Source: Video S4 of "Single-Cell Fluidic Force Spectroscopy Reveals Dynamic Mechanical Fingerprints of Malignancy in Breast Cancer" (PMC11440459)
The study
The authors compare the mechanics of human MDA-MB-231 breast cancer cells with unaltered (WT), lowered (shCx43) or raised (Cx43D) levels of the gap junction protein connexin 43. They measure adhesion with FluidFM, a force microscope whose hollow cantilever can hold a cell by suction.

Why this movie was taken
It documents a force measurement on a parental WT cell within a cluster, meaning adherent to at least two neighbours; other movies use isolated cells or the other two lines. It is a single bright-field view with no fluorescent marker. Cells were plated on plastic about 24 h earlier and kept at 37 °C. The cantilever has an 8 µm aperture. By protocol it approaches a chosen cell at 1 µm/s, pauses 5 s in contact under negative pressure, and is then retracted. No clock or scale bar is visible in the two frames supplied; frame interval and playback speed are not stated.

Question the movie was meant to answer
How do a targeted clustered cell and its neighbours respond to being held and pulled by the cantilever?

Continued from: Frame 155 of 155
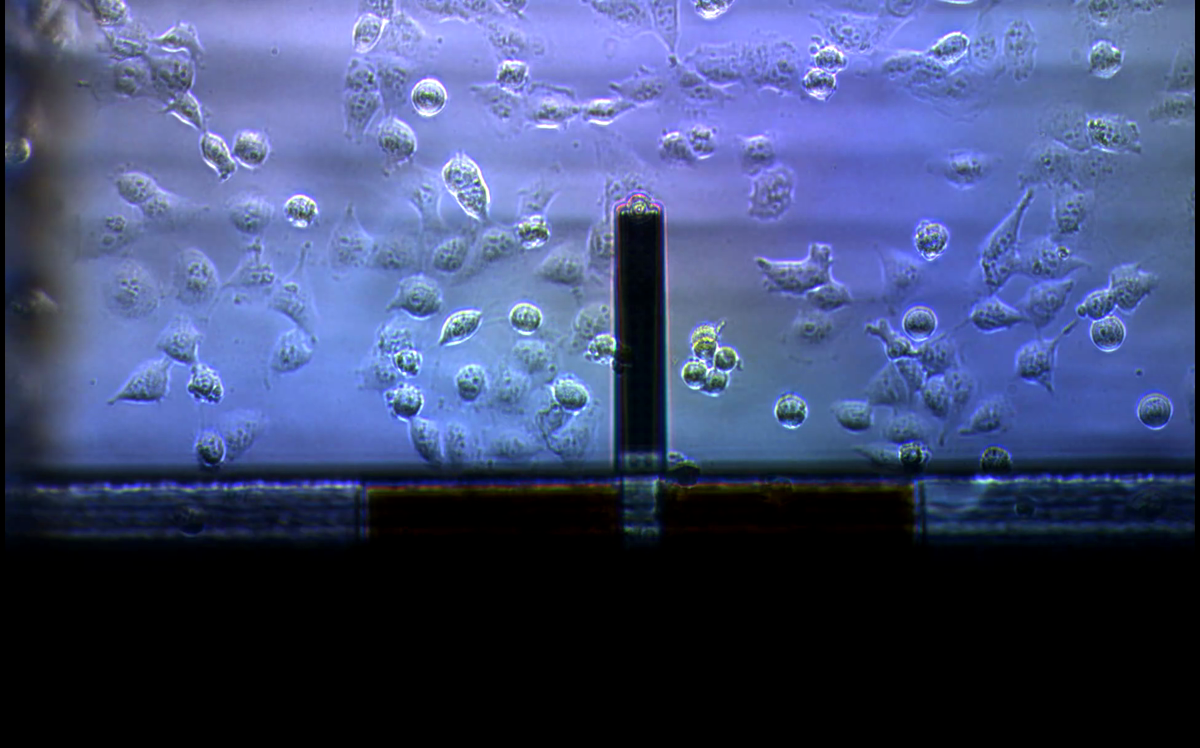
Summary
MDA-MB-231 cells balance internal actomyosin tension against integrin attachments to the plastic and looser contacts with neighbours. The frame interval is unknown, so times are frame numbers. The layer was still in frames 1–27, then rode passively with the dish until about frame 33, keeping its spacing and contacts.

That move brought a compact cell, touching several neighbours, under the aperture. The tip came into the plane of the cells by about frame 37 and held there, with no neighbour moving clearly, until frame 88. From frame 89 the lever's appearance changed continuously until about frame 104, the probable lift. The flat and elongated cells just ahead recoiled from the tip in the same frames, then crept slowly until about frame 139. When the dish moved away (frames 140–155), the target's site was bare except for a small speck, while its visible neighbours remained. The target was therefore probably pulled off, beginning at frame 89, and may be held at the tip, although its outline cannot be told from the probe.

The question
Largely answered. The target probably detached: it is visible before the approach, covered from frame 31, and missing from its site once uncovered at frame 141. The paper's own title for the movie also calls it a detachment. Two neighbours responded by drawing away from the aperture, not by being dragged toward it. From frame 88 to the end the flat cell's margin retreated by about a fifth to a quarter of the target's width, roughly three quarters of this by frame 104; the elongated cell's margin retreated by about a tenth. Both became compact and bright-edged, and remained so after the lever left, so shadowing is not the explanation. The cell beyond the elongated one, the two-compartment cell and distant cells did not move. The contacts evidently yielded before the neighbours' anchorage did. The lever hid the separation itself, so stretching, the order of rupture and the force cannot be read from these frames. In other work with the same method, the cell-cell share of detachment force was negligible for L929 fibroblasts and strong for arterial endothelial cells (PMC5385528), so the balance depends on cell type.

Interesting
1. Recoil started within about two frames of the lift, was fast, then slowed (frames 89–139). This suggests that the contacts were under tension and that the freed edges relaxed viscoelastically, perhaps helped by myosin. A neighbour also recoiled in the paper's shCx43 cluster movie, whereas a bystander near the tip in the isolated WT movie barely changed. I am confident of the recoil, moderately of its cause. Live actin and calcium imaging, with and without myosin inhibition, would test it.

2. The vacated site looks bare apart from one speck (frames 141–155), suggesting that the target came away largely whole. Bright field would miss thin membrane or adhesion remnants, and the speck could be debris, so confidence is moderate. Membrane dye and paxillin or integrin labelling would show whether adhesions peeled off cleanly or left a footprint; imaging the probe would confirm capture.

3. The response was uneven: the flat cell recoiled most, the elongated cell less, and the spread cell on the target's other side showed no clear movement of its exposed edge. Contact size, contact strength or anchorage to plastic could explain this. Confidence is low, because the lever covered parts of the group. Labelling cadherins, connexin 43 and focal adhesions before the pull would separate the options.

